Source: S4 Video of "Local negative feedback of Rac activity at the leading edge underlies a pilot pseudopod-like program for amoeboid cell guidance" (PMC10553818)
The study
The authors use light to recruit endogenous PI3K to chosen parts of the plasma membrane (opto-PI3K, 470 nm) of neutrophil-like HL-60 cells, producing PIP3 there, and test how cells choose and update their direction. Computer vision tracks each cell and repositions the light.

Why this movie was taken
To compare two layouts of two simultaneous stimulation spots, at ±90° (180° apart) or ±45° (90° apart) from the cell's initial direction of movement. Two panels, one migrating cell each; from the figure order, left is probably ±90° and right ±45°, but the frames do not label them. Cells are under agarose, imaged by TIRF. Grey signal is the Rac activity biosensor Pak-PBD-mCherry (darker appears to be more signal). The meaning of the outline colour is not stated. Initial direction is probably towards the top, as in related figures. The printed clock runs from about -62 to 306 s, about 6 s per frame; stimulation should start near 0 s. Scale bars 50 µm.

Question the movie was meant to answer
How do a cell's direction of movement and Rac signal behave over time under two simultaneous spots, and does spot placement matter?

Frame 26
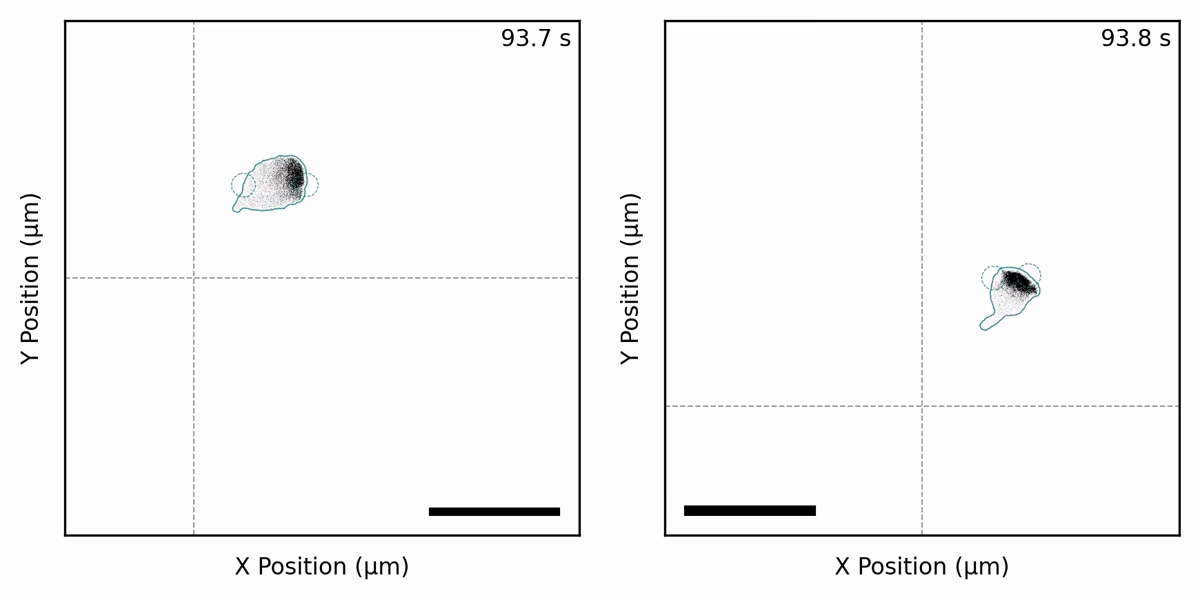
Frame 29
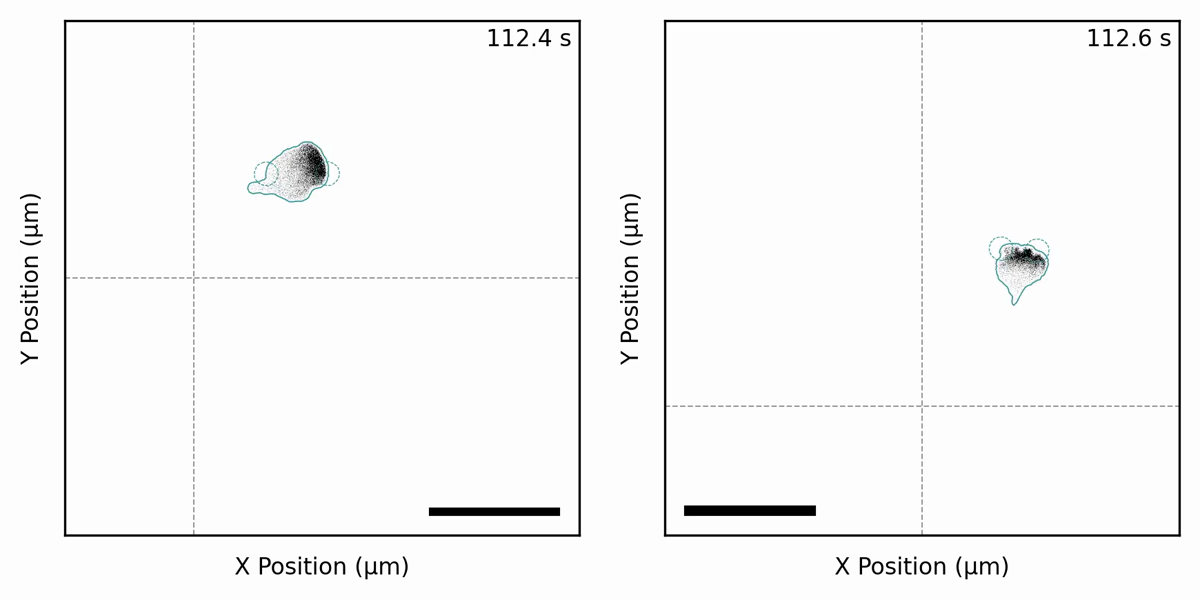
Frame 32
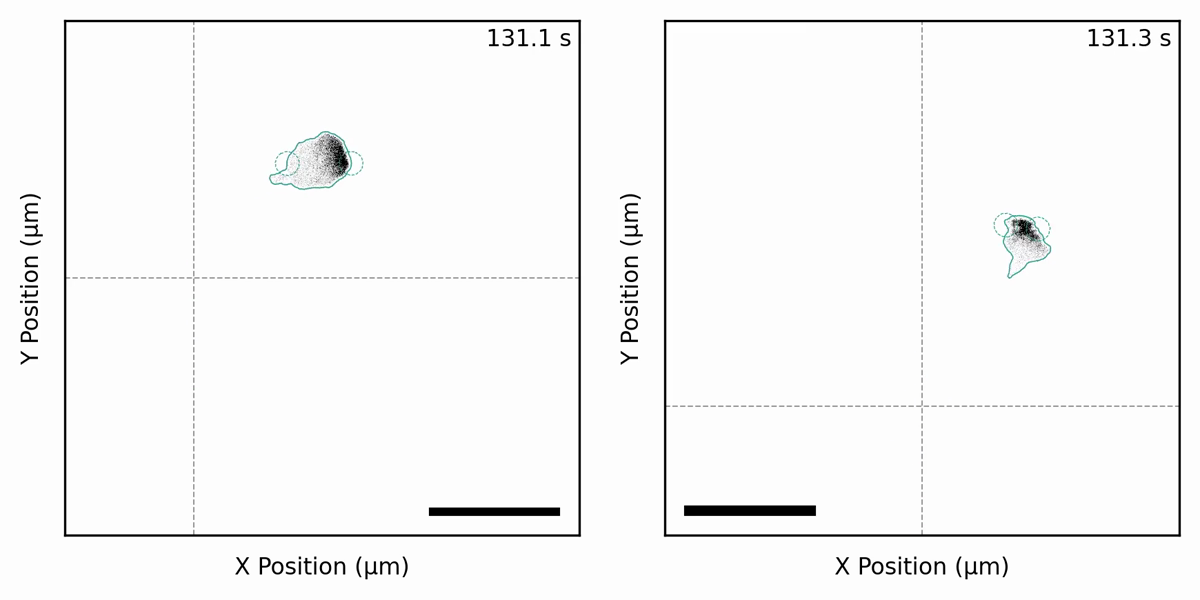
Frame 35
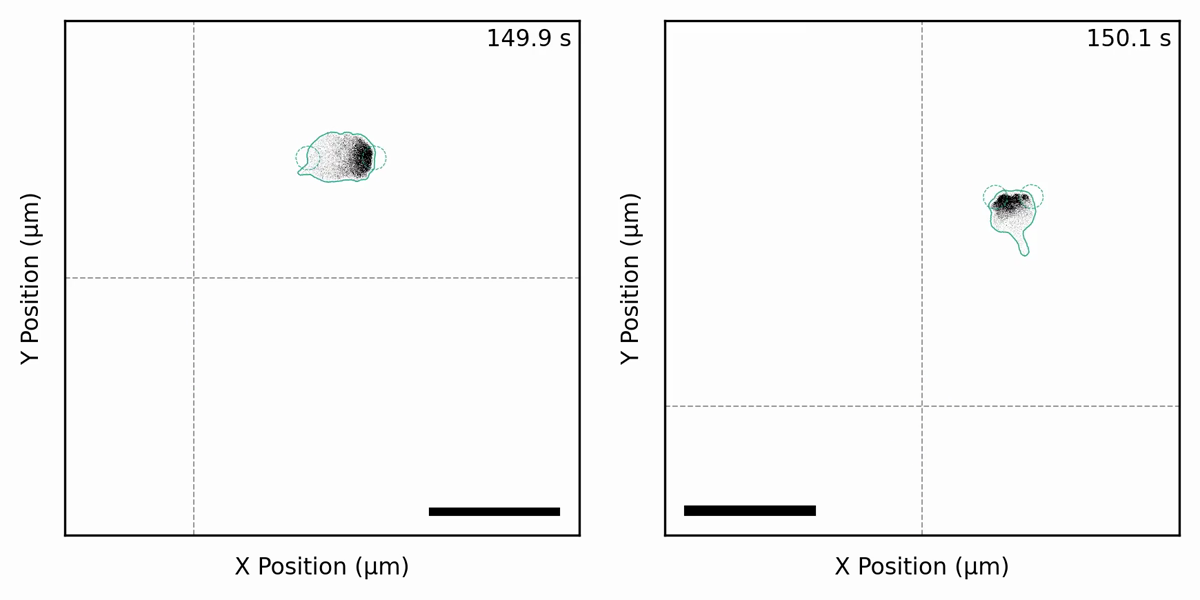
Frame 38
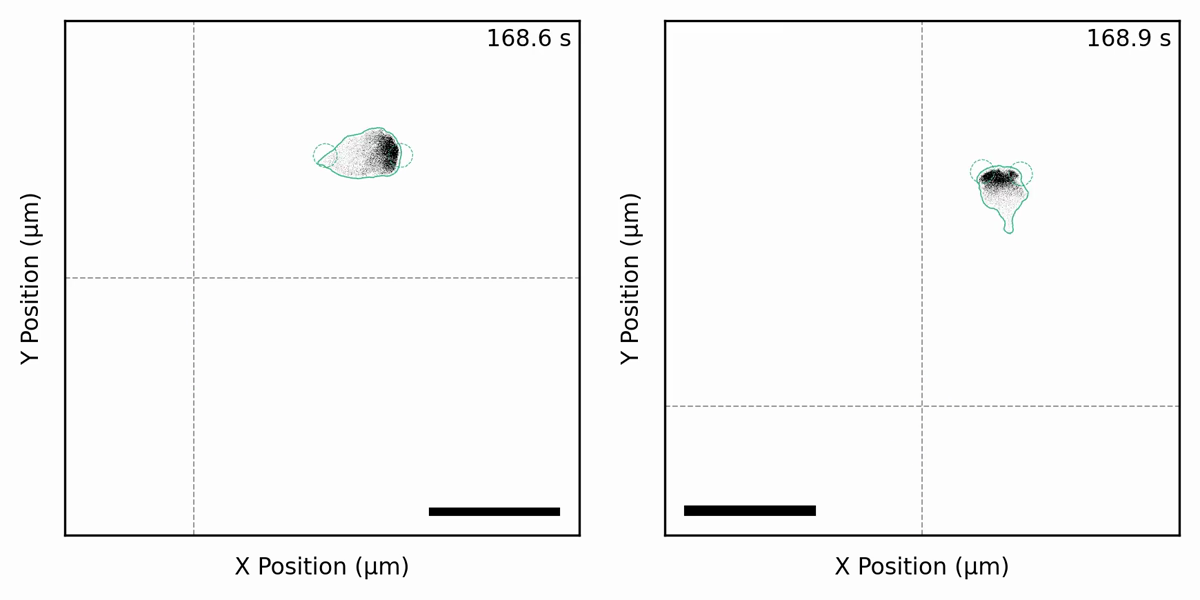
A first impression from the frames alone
The Rac front repeatedly leaves a spot that is still illuminated, moving right, central, left, central, left. Seen: Rac is beside or beyond the right spot to about 94 s, spans the gap by 106-112 s, favours the left spot from about 150 s, is compact between spots at 200 s, rebuilds at the left spot by 225 s, and broadens across the gap again by 256-263 s. Both spots are redrawn throughout. Simple local positive feedback at a lit site would predict that the winner stays. Inference: slow local inhibition, depletion or adaptation at the used site could push the front onward, letting one front sample two close inputs over time. Averaging of both inputs, or spontaneous wandering, remains possible.

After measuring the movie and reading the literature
Cell front switches once between two lit spots
One crawling white-blood-like cell lit at two nearby points of its front headed for one light, then after about two minutes shifted towards the other although both spots were still drawn as lit; the source paper reports this switching in about half of such cells.

A neutrophil-like cell lit at two points of its front could lock on to one or alternate. The first reader saw Rac go right, centre, left, centre, left and suspected slow local inhibition. The test that would decide the cause, PIP3 at both spots in many cells, cannot be run here; the movie has one ±45° cell and no PIP3 channel.

I fitted the drawn spots and placed the brightest Rac on the line between them. Rac lay right of the midline in 22 of 22 frames up to 131 s, crossed at about 137 s and lay left in 24 of 25 frames afterwards. Four ways of weighting Rac give the same switch frame, and the cell's own midpoint did not move. Later returns are brief and depend on the measure. So there is one durable switch, not five stages. Nor did the front fully leave one spot for the other: by an unthresholded measure the unlit gap was brightest in 32 of 47 frames, which replaces a biased first estimate.

Heading swung with Rac from +50 to -38 deg, meeting the paper's rule for a reverser. The one ±90° cell turned and stayed. One unlit and one front-spot cell ranged over 48 and 27 deg, against 86 deg here.

Against a special cause: rightward drift began before the light, and a free random walk with similar steps covers this range in 27% of runs. Drawn spot overlap was balanced, but real light is unmeasured, and the paper's ±90° average light looks stronger on the winning side. Wandering is not excluded.

For local negative feedback: Rac in the right spot was already lower just before the crossing, and in one S5 cell Rac fades under constant local light, and the pre-lit half then responds less. The mechanism therefore exists in these cells; that it caused this switch is inferred.

The paper reports the phenomenon: 16 of 33 ±45° cells against 4 of 46 ±90° cells reverse, with a slow local front inhibitor inferred; Fig 2D appears to show these cells. Related papers cover switching between opposing gradients, competing fronts and models of the inhibitor. What remains is a one-cell Rac trace straddling the gap. The finding is real in simpler form and already explained by its authors.

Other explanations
(a) Spontaneous or weakly guided wandering within a sector widened by the two spots: about 25%. For: drift before light; random walk with 8.3 deg steps gives range of 86 deg or more in 27% of runs and as large a mean shift in 10% (6 deg steps: 7% and 2%). Against: a stationary AR(1) fitted to the one unlit cell gave neither in 4000 runs, but that null rests on one cell.
(b) Averaging of both inputs plus noise: about 11% as the main account. For: gap strictly brightest in 32 of 47 frames. Against: 22 of 22 frames right of centre, then 24 of 25 left.
(c) Unequal light, retargeting or display artefact: about 4%. Against: balanced overlap, heading follows Rac. For: real light is not shown, and in S4 Fig B (±90°, n = 46) the mean light trace looks stronger on the winning side (by eye), so equal input should not be assumed.
(d) Depletion or a refractory activator rather than an inhibitor: not separable here; included in the 60% as the same kind of local negative regulation. A reviewer raised it.

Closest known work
Nearest: PMC10553818 (source; opened): same phenomenon, what appears to be the same cell, same explanation. Left over here: only a Rac position trace for one cell and its tendency to straddle the gap.
PMC12874148 (iScience 2026; passages opened): models of the Town and Weiner inhibitor; wave-pinning reproduces two-sided choice, and an added inhibitor alone fails the local-to-global reversal. The passages read do not mention ±45° switching.
PMC3897492 (PLoS One 2014; passages opened): neutrophils switch back and forth in opposing gradients; its model says adaptation alone is insufficient. Differs: external gradients, tracked up to 80 min, and the passages read report motion, not Rac.
PMC10150694 (Cell Syst 2023; passages opened): HL-60 fronts compete in bifurcating channels; the losing front may be refractory. Differs: physically split fronts.
PMC3096608 (search result only): pseudopod feedback model.

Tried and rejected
First segmentations failed in early and late frames; replaced after measuring panel limits, checked by overlay. My thresholded gap measure was biased and is replaced. Rejected: five equal stages; regular oscillation; uneven drawn spot overlap; shape shift. The S2 side-spot cell was dropped: weak signal, noisy angle (step SD 22-49 deg). A check's lit side is the right half of the cell.

